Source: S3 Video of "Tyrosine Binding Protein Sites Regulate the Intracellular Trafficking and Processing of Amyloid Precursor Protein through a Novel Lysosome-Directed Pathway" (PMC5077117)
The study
The authors use photoactivatable GFP (paGFP) and live confocal imaging to follow amyloid precursor protein (APP) inside SN56 cells (a mouse septal neuron x neuroblastoma hybrid line, differentiated with dibutyryl cAMP), and test what the tyrosines in APP's cytoplasmic tail do in its intracellular transport.

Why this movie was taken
It is one of a set comparing normal APP with single tyrosine mutants. The transfected cell carries a shortened APP (last 112 amino acids) with the Y738A mutation, fused to paGFP (green, only weakly fluorescent until hit by 405 nm light), LAMP1-mRFP (red, lysosomes) and GalT-CFP (blue, Golgi). White circles mark the initial photoactivation regions, drawn on the Golgi. Photoactivation alternates with imaging for 15 min (label 'Photoactivating'), then the cell is imaged without it ('No Photoactivation'). Single panel, optical section 1 µm, 37°C, one image about every 30 s; no clock is printed. Scale bar 5 µm.

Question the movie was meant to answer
Where does Y738A APP activated in the Golgi go over time, and does its signal overlap with the lysosome marker or not?

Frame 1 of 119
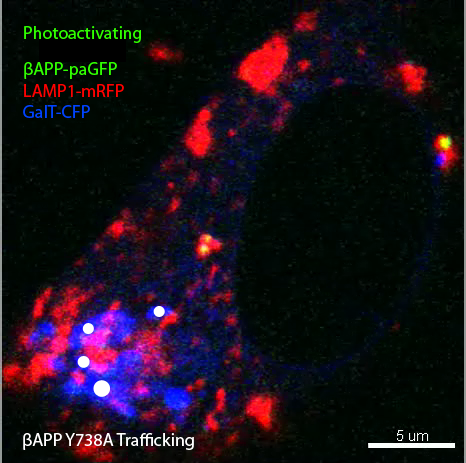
APP is a single-pass membrane protein that passes through the Golgi and is sorted there towards the cell surface, endosomes or lysosomes. Adaptor proteins make that choice by reading short motifs in its cytoplasmic tail. Y738, by the 751-residue numbering, is the first tyrosine of the YENPTY motif, which in other work binds endocytic and signalling adaptors. Here it is alanine, so the experiment asks whether APP leaving the Golgi still reaches lysosomes without it. Activating paGFP only in the Golgi makes a traceable cohort from a pool that is otherwise nearly dark.

The cell is at its starting point. The Golgi, marked by GalT-CFP, is a compact, lobed cluster beside the large unlabelled nucleus, and the activation sites lie on it. LAMP1 compartments crowd around and between the Golgi elements, and larger ones, probably clustered or enlarged lysosomes, sit further out around the nucleus. Because they are so close, overlap within the Golgi region will be weak evidence of delivery; distant lysosomes will be a better test.

No clear APP signal stands out in the Golgi yet. Two LAMP1-positive clusters, one near the Golgi-facing side of the nucleus and one across it, already carry green-channel signal. With activation only starting, this is probably autofluorescence or previously activated paGFP, and should not be counted as delivery.

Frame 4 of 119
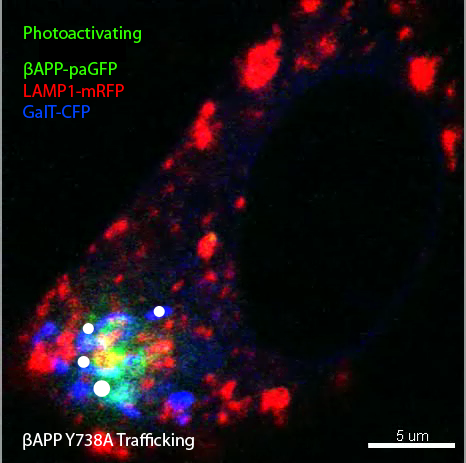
The Golgi now holds a visible cohort of Y738A APP. The paGFP signal appears across its central lobes by the first image after the start, about 30 s in, then changes mainly in distribution. This jump reflects 405 nm light switching on APP already resident there, not new protein arriving. APP extends beyond the small activation sites, consistent with fast diffusion through connected cisternae, though scattered activating light could contribute. Several outlying GalT elements stay largely unlabelled, including one with its own activation site, so they probably hold little APP or are poorly connected to the core.

APP overlaps LAMP1 in the Golgi centre from that same first image. In earlier work on normal APP in these cells, transfer to LAMP1 compartments was reported within seconds of activation (PMC4237969), so very fast delivery is possible. Stacked membranes, LAMP1 passing through the Golgi, or direct activation of APP in adjacent endosomes and lysosomes could look the same, so this overlap alone does not show transport. A faint APP haze now surrounds the core, possibly early carriers. Distant lysosomes gain no APP, and the two initially positive clusters have faded, supporting the decision not to count them as delivery.

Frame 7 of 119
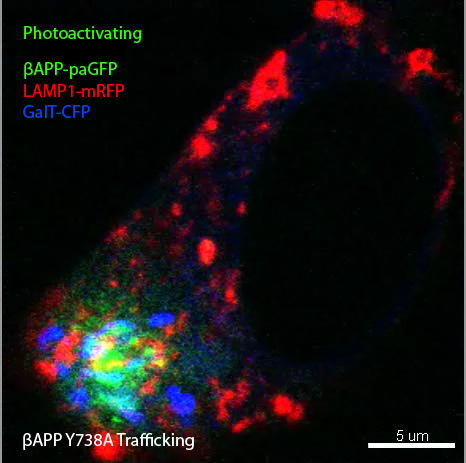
The Y738A APP cohort is still building in the Golgi core and is now spreading beyond it. Over about 90 s the APP signal strengthens across the central lobes as repeated activation adds molecules, while a faint grainy haze widens through the cytoplasm toward the cell edge and the nucleus. The haze probably includes carriers too small to resolve, though APP in the ER or at the surface, or scattered activation, could add to it. The outlying GalT elements remain largely unlabelled, so they are still not exchanging much APP with the core.

LAMP1 elements on the nucleus-facing flank of the core progressively gain APP overlap, whereas LAMP1 clusters on the opposite flank gain little. This selectivity fits early local delivery, but Golgi membrane lying alongside could look the same. Distant lysosomes remain APP-negative. Two large ones now show dark centres, perhaps lumens or gaps within clusters, although lysosomes shifting through the thin section could also expose these.

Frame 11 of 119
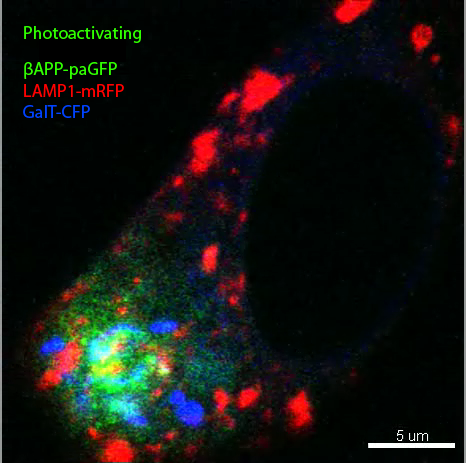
The Golgi keeps supplying labelled Y738A APP to the surrounding cytoplasm. Over about 2 min the basal Golgi still brightens by roughly a fifth and the upper core nears the top of the display range, while the APP haze grows faster, by about a third near the Golgi and by half along the nucleus. Repeated activation is therefore still adding labelled APP more quickly than the Golgi loses it, and part of that cohort is probably leaving into the haze, although stray activating light could also feed it. Small APP-rich spots lacking LAMP1 appear briefly around the core; they may be carriers, but imaging every 30 s is too slow to track them.

The APP- and LAMP1-positive element on the nucleus-facing flank also contains GalT in places, which weakens its reading as lysosomal delivery. The LAMP1 cluster on the opposite flank still gains little APP, and distant lysosomes remain APP-negative while they move and regroup. The largest has lost its dark centre, so that was probably a changing section or cluster arrangement. The outlying GalT elements also stay largely unlabelled.

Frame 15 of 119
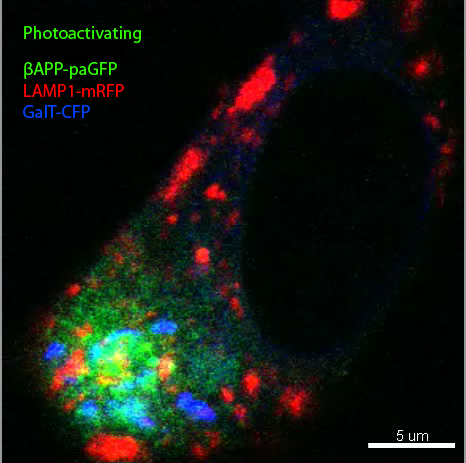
The Golgi cohort of Y738A APP now looks more separate from GalT. Over these 2 min, APP-rich patches with little GalT fill in along the nucleus-facing half of the core, beside lobes where the two still coincide. Much of this is probably loss of the GalT-CFP signal, not APP moving to new membrane: GalT-CFP in the core has been fading since activation began, whereas the unlabelled outlying GalT elements stay as bright as before. The 405 nm light aimed at the core probably bleaches CFP there. Some patches may still be trans-Golgi network or nearby endosomes, but low GalT alone cannot identify them. The persistence of bright GalT outside the core also suggests that those elements exchange little membrane with it.

The surrounding haze thickens further, by about a fifth. The LAMP1 element on the nucleus-facing flank keeps its APP, though the overlap fluctuates. The cluster on the opposite flank now shows modest overlap too, as do a few small LAMP1 structures around the core, so the earlier contrast between flanks is weakening. This may be early delivery to perinuclear late endosomes or lysosomes, although APP haze lying over LAMP1 could contribute.

The large lysosome just beyond the Golgi stays essentially APP-negative, as do distant ones, even as one elongates and shifts along the cell edge toward the Golgi. Any delivery is therefore still local and selective.

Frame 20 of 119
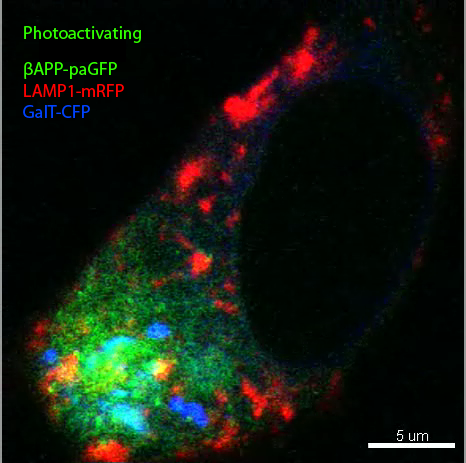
Y738A APP is now building up in LAMP1 compartments on both sides of the Golgi. Over about 2.5 min, the cluster facing away from the nucleus catches up with the nucleus-facing one, and both keep clear overlap across successive images. This strengthens the case for delivery to perinuclear late endosomes or lysosomes, though the APP haze also thickens here and membranes packed within the optical section could still mimic it. That haze extends further up the cell body. The core's sharp APP-rich patches blur into a broader bright area without any fall in its overall signal, so renewed activation still keeps pace with whatever the Golgi exports.

Distant lysosomes are mobile but still essentially APP-negative. One cluster travels along the cell edge around the nucleus toward the Golgi, and by the end a narrow LAMP1 strand lies between it and the next cluster. A lysosome midway along the nucleus also gains a thin projection. These may be tubules or lined-up small lysosomes, probably moving on microtubules; fusion cannot be judged at 30 s intervals.

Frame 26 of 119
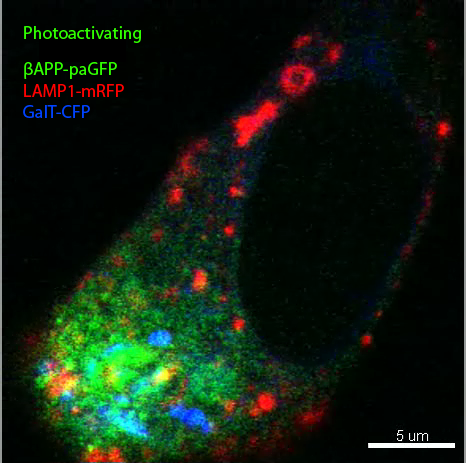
Y738A APP is spreading further from the Golgi while also staying in LAMP1 compartments beside it. Over about 3 min, the APP haze becomes coarser between the core and the nearest cell edge and extends further along the cell body and nucleus. The grains probably include post-Golgi carriers or endosomes, most of them lacking LAMP1, while APP stays strong in GalT-poor parts of the core.

Both flanking LAMP1 clusters keep their overlap, making chance alignment less likely. Small APP-rich spots also touch LAMP1 membranes at the cell's base, and the lysosome midway along the nucleus shows slight overlap; each could be early delivery or haze lying over it.

Lysosomes furthest from the Golgi remain essentially APP-negative. One cluster between them and the Golgi loosens into smaller bodies, while beyond it a blurred LAMP1 patch resolves into a ring about 2 µm across. LAMP1 sits in the limiting membrane, so this is probably a large lysosome cut through its lumen, perhaps as it entered the section. Real lumens may therefore explain some earlier dark centres.

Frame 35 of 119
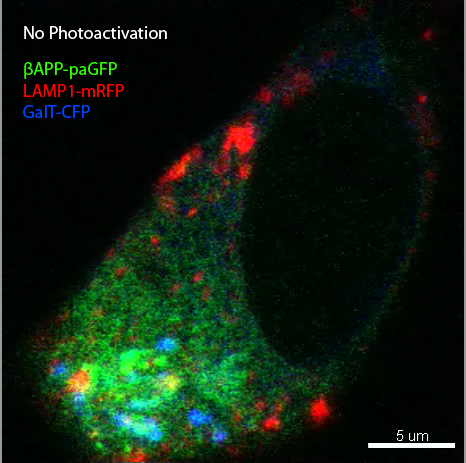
With activation over, the Golgi is no longer being topped up with labelled Y738A APP, so this begins the chase. For about the first minute the core holds its signal; over the next 2 min its strongly labelled area shrinks by roughly 40% and the broad central patch breaks into smaller pieces, while APP persists in GalT lobes at the base. The haze thins next to the Golgi but holds along the nucleus and rises slightly beyond it, so it is becoming more even. This fits net export into carriers and other membranes, although bleaching could account for some of the loss.

The outlying GalT element nearest the core, which had its own activation site, now carries APP slightly above the surrounding haze, so it is not completely cut off from the cohort. The other isolated elements still stand out much less.

The LAMP1 cluster on the flank away from the nucleus keeps strong APP overlap, although its APP is still no brighter than the crowded surroundings. The nucleus-facing overlap shrinks and still lies close to GalT. Along the cell edge, gathering LAMP1 bodies show slight APP overlap, possibly the first delivery further out, but the haze there makes this uncertain.

The large cluster beside the nucleus stays APP-negative. The LAMP1 ring loses its outline within about 30 s, more likely leaving the section or regrouping than breaking down.

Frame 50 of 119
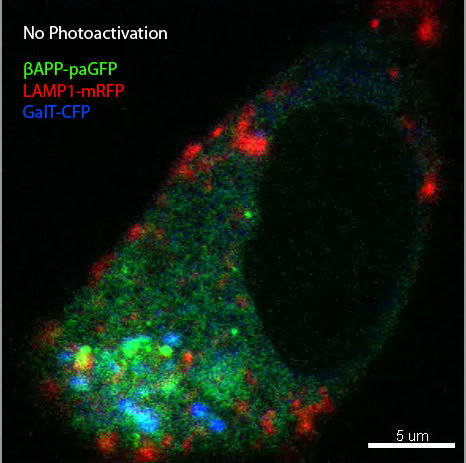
About 7.5 min deeper into the chase, labelled Y738A APP is draining from the Golgi while the cytoplasm beyond it holds its share. The haze thins beside the Golgi, stays nearly level along the nucleus and rises in the cytoplasm at the nucleus's far end, so the cohort is spreading through the whole cell, not simply vanishing. The total signal in the section still falls by about a tenth, through bleaching, degradation, movement out of the section, or γ-secretase cleavage, which releases the paGFP-tagged tail into the cytoplasm (PMC4237969). An APP-rich patch in the upper core persists; GalT-CFP is beginning to recover there, so the patch probably includes bleached Golgi membrane as well as any trans-Golgi or endosomal membrane. It ends with a compact round knot beside it.

The LAMP1 cluster on the flank away from the nucleus keeps its APP while its surroundings dim, so it comes to stand out, and APP now rivals or exceeds LAMP1 in part of it. This is better evidence of retention there than the earlier overlap. The nucleus-facing overlap stays compact for several minutes before its LAMP1 signal fades, so that association looks less stable.

A small LAMP1 body beside the nucleus, roughly 14 µm from the core, carries an APP-channel spot for about 2 min early on. This may be distant delivery, although autofluorescence is possible. Sharp LAMP1-negative APP spots then recur beside the nucleus, and one touches a LAMP1 body for a few images without clearly merging. The large lysosome there and most along the cell edge stay APP-negative.

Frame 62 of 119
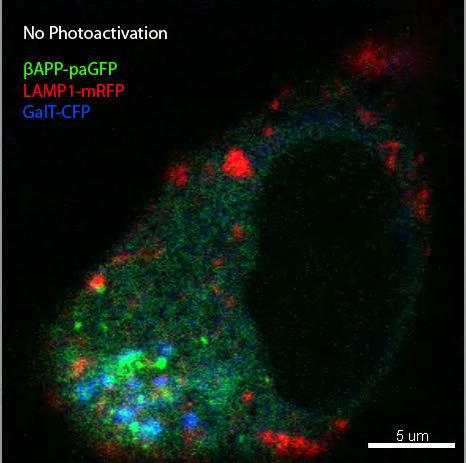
Labelled Y738A APP keeps leaving the Golgi region about 6 min further into the chase, and some is now disappearing from the lysosomal pool. The LAMP1 cluster on the flank away from the nucleus holds clear overlap for about 2.5 min, standing out at roughly twice its surroundings, then loses more than half of its APP within about a minute while its LAMP1 barely changes; a partial rebound follows. This weakens my case for lasting retention and fits delivery followed by degradation or γ-secretase cleavage. The drop is too abrupt for bleaching, but a GalT element across the Golgi dims at the same moment, so movement through the section could contribute. The paGFP sits on APP's cytosolic tail, so acid quenching would apply only to APP already taken into internal vesicles.

The upper-core patch persists as a crescent with bright knots as GalT signal recovers within it, and some basal GalT lobes still contain APP, so Golgi emptying is incomplete. A LAMP1 body at the cell edge acquires APP signal, now partly a spot at its margin. It may be a docking carrier, but neighbouring LAMP1-negative spots show that APP also travels separately.

The large lysosome beside the nucleus compacts but stays APP-negative, as do those beyond it. The nucleus shifts about 2 µm toward the cell's base and the cell's far edge draws in by a similar amount, while the Golgi moves much less, so the cell body is probably reshaping.

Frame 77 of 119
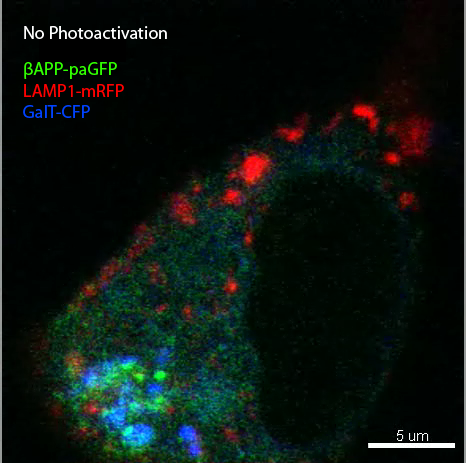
Labelled Y738A APP keeps draining from the Golgi about 7.5 min further into the chase, but unevenly. The crescent in the upper core shrinks and dims while GalT becomes stronger around it, so it now looks more like ordinary Golgi membrane that still holds some APP. One round APP-rich, LAMP1-negative knot beside it stays bright throughout, and a second comes and goes. The first knot's persistence suggests a slow-emptying trans-Golgi or endosomal compartment, not a carrier about to depart. APP also remains in the basal GalT lobe. The haze thins near the Golgi and along the nucleus but not at the nucleus's far end, so it is now more even across the cell.

The APP spot beside the LAMP1 body at the cell edge lasts only about 1.5 min before fading, so it could be a brief contact or delivery followed by loss. The flank cluster away from the nucleus keeps weak, fluctuating overlap.

The large lysosome beside the nucleus shrinks in section, then enlarges as LAMP1 bodies gather there, probably by regrouping or moving through focus. It and the lysosomes beyond remain APP-negative. The nucleus shifts roughly another 2 µm toward the cell's base, and the cell's far edge again draws in with it as distant lysosomes move around that end, consistent with continued reshaping of the cell body.

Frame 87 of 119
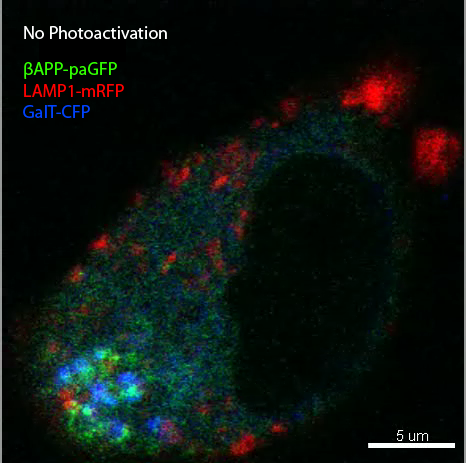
Labelled Y738A APP is now mostly confined to compact remnants of the Golgi region, over an even background haze, about 5 min further into the chase. The round, LAMP1-negative knots persist for the first few minutes, the brighter one fading over the last minute or two. Small APP spots then appear briefly just outside the core, and by the end the knots no longer stand apart, while APP remains beside or over separate GalT lobes. This could reflect late departure of carriers, but movement through focus is as likely. A LAMP1 body on the flank away from the nucleus shows partial APP overlap, so local association continues at a low level.

The large lysosome beside the nucleus loosens into smaller bodies, supporting its reading as a cluster. At the nucleus's far end, small lysosomes gather against a blurred LAMP1 mass that sharpens, while a second mass moves outward by more than 1 µm before the last image. All remain essentially APP-negative. The nucleus has stopped moving toward the base. In the last image the nucleus, Golgi, cell edges and both LAMP1 masses all shift together by over 1 µm away from the base, so this is a stage or focus adjustment, not a reversal by the cell.

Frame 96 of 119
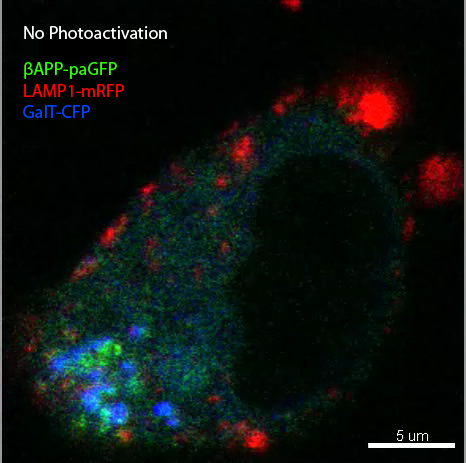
The Golgi keeps losing labelled Y738A APP over this roughly 4.5 min of chase, leaving more GalT-only membrane at its base. The upper GalT lobes line up into a more continuous ribbon with APP still along its nucleus-facing edge, probably trans-Golgi network or nearby endosomes. Two round, LAMP1-negative APP knots stand out again beside the core about 2 min in, then fade, so their earlier loss was more likely movement through focus than departure.

A LAMP1 body along the cell edge shows APP overlap for a minute or two but has little by the end, again favouring brief contact or delivery followed by loss. Overlap on the flank away from the nucleus also weakens.

Lysosomes beside the nucleus regroup into a compact cluster, and small ones appear along its far side, all essentially APP-negative. The outer LAMP1 mass shifts over 1 µm toward the base. It lies beyond the visible cytoplasm, perhaps in a thin process or neighbouring cell, so its lack of APP is weaker evidence than I implied.

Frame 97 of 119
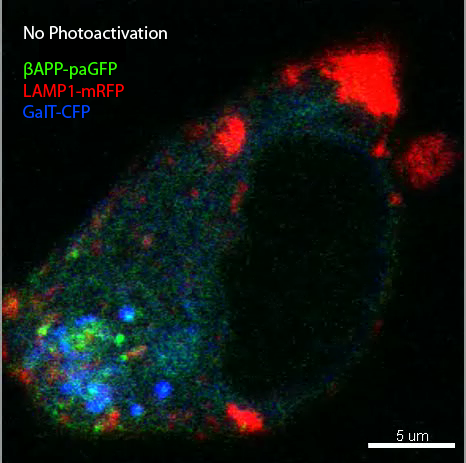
The cell is probably being viewed through a slightly different section rather than undergoing rapid transport. The nucleus, Golgi elements and surrounding LAMP1 bodies all shift together by just over 1 µm, as refocusing or a stage shift would produce. The saturated LAMP1 mass at the nucleus's far end now spans about 4 µm, too large a change for lysosome growth or fusion in about 30 s, so the section has probably entered more of a thick cluster.

The new section also cuts the upper GalT ribbon into patchier pieces and shows compact Y738A APP knots beside it. At least one is bright and LAMP1-negative, supporting persistence of this pool out of focus. Another lies against a short LAMP1 strand, and a spot on the flank away from the nucleus partly overlaps LAMP1, so local association remains. The enlarged mass and the lysosomes around the nucleus still show no clear APP, strengthening the evidence that little has reached them.

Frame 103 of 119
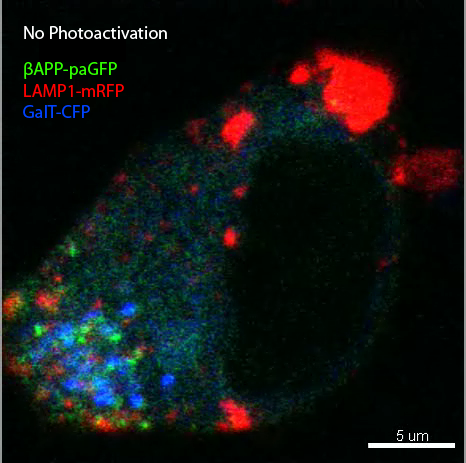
The remaining labelled Y738A APP persists in small pools around the Golgi over about 3 min. The round, LAMP1-negative knot beside the core stays through successive images, favouring a slow-emptying trans-Golgi or endosomal compartment over a departing carrier. The APP patch among the upper GalT lobes resolves into separate spots only in the last image, where GalT also looks more punctate, so a slight focus change may contribute. The LAMP1 body at the cell edge and those along the base carry partial APP overlap, consistent with continued local delivery or contact.

The saturated LAMP1 mass at the nucleus's far end rounds up, probably as clustered lysosomes repack. Tiny APP-channel specks appear in or against it midway and recur, so I should soften my claim that it shows no clear APP; trace delivery is possible, but autofluorescence could explain them. Along the Golgi-facing side of the nucleus, a LAMP1 strand gives way to two separate small lysosomes, both APP-negative, by separation or by one entering the section.

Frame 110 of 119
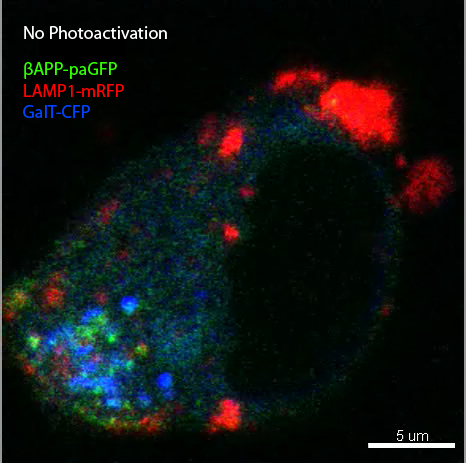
Y738A APP reaches a LAMP1 body at the cell edge beside the Golgi, then the association weakens again over about 3.5 min. APP becomes bright in and around this body within the first minute, stays strong for about two minutes, then drops to a weak mixed signal. This fits another transient contact or delivery followed by loss, though movement through focus could do the same. Overlap at the base also weakens. The round APP knot beside the core dims but stays, and the isolated GalT elements remain largely free of APP, so the residual cohort is still held in select compartments.

At the nucleus's far end, the LAMP1 mass flattens, shrinks in section by about a quarter and moves about 1 µm toward the nucleus, while smaller lysosomes string out beside it, probably as a cluster rearranges. One APP-channel speck persists and travels with the mass, so it belongs to that structure rather than being noise; autofluorescence or trace APP remain possible. The other nearby lysosomes stay essentially APP-negative.

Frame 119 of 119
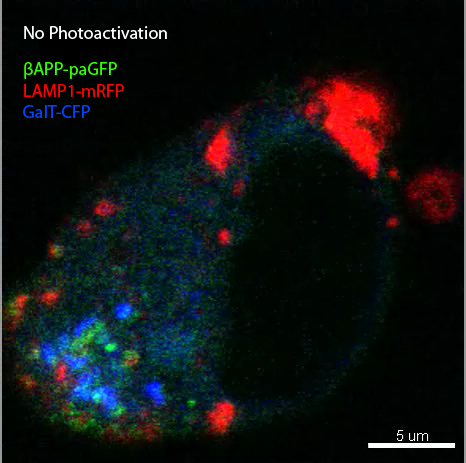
Late in the chase, Y738A APP still meets LAMP1 compartments near the Golgi while a residual pool stays behind. Over about 4.5 min, APP brightens again at the cell-edge LAMP1 body, then fades there as LAMP1 stands out more. A small body further along the edge and one on the nucleus-facing side of the core carry mixed APP and LAMP1 through several images, favouring real association over chance alignment. The round LAMP1-negative knot also persists, and APP remains among the upper GalT lobes.

At the nucleus's far end, the LAMP1 mass opens a gap, bends into an arc, then closes into a wedge along the nucleus, as a cluster of lysosomes would. Its APP-channel speck is no longer evident, so the case for APP there weakens, though saturated LAMP1 could hide it.

Overall, Y738A APP leaves the Golgi and overlaps some nearby lysosomes, with little sign of reaching distant ones. Whether the mutation reduces delivery requires the normal-APP comparison.

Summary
The Golgi passes APP into carriers and endosomal membranes, and cytoplasmic-tail motifs help choose its route. Activating Y738A APP-paGFP there labels a cohort within about 30 s (by frame 4). Over the 15 min of activation the Golgi signal keeps rising while APP haze and small carrier-like spots spread through the cell body. LAMP1 clusters beside the Golgi gain APP, first on the nucleus-facing flank and on both by about 10 min (frame 20). After activation ends, the Golgi core breaks into smaller APP pools. Haze falls beside the Golgi, holds along the nucleus and rises at the nucleus's far end until about 25 min (frame 50), so the cohort spreads before the section's total signal drops more clearly. The strongest LAMP1 overlap weakens abruptly just before 30 min (frames 55–57). From then to 59 min, residual APP persists in a few compact pools, while overlap with nearby lysosomes comes and goes. Lysosomes around the nucleus regroup but gain almost no APP. Whole-field steps at frames 87 and 97 are stage or focus adjustments.

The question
The movie answers this partly. Y738A APP leaves the Golgi into haze and LAMP1-negative spots, and some overlaps LAMP1 near the Golgi. The best evidence is the flank cluster away from the nucleus: after activation stops it keeps its APP while its surroundings dim, reaching about twice their level (frames 53–55), then loses more than half within about a minute. Mixed bodies at frames 110–119 show that later overlap continues. Most distant LAMP1 remains APP-negative, as frames 15, 50, 96 and 119 show; one small body beside the nucleus (frames 36–40) and a speck in one mass (frames 102–113) are the only possible exceptions. Crowded membranes, focus changes, 30 s sampling, and loss by bleaching, degradation or γ-secretase release of the tagged tail (PMC4237969) prevent firm measurement of delivery. In the companion normal-APP cell, overlap also lies mainly within or beside the Golgi and fades by the end, so comparing these two cells by eye does not show whether Y738A reduces delivery; several cells, quantified alike, are needed.

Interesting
1. GalT-CFP in the Golgi core loses about two thirds of its signal during activation, while isolated GalT elements stay bright and mostly APP-free. The 405 nm light probably bleached the core (GalT-CFP bleaching is known in this protocol, PMC4237969), which makes the movie a rough connectivity test: the isolated elements exchange little with the core. It also means that low GalT does not prove post-Golgi membrane. The nearest element gains some APP by the end of activation, so isolation is incomplete. I am fairly sure of the pattern. Deliberate GalT bleaching and APP immunostaining would test it.

2. A round, LAMP1-negative APP knot can be followed beside the core for about 17 min (frames 50–84), and one recurs until the end. It may be a slow-emptying trans-Golgi or endosomal compartment. Similar knots appear in the companion Y709A and Y743A cells, so they are not special to Y738A. Confidence is moderate. TGN46, EEA1 or Rab11 markers and fast 3D imaging would test identity.

3. The APP haze is several times stronger here than in the companion normal, Y709A and Y743A cells, and almost stops at the nucleus, where signal rises only faintly. This suggests mostly membrane-held APP, perhaps in the ER, but γ-cleavage would free the paGFP-tagged tail, and a few fragments or out-of-focus light could explain the nuclear rise. Expression, display settings and stray activation may differ between single cells. Confidence is low to moderate. An ER marker, γ-secretase inhibition and a soluble paGFP control would test it.

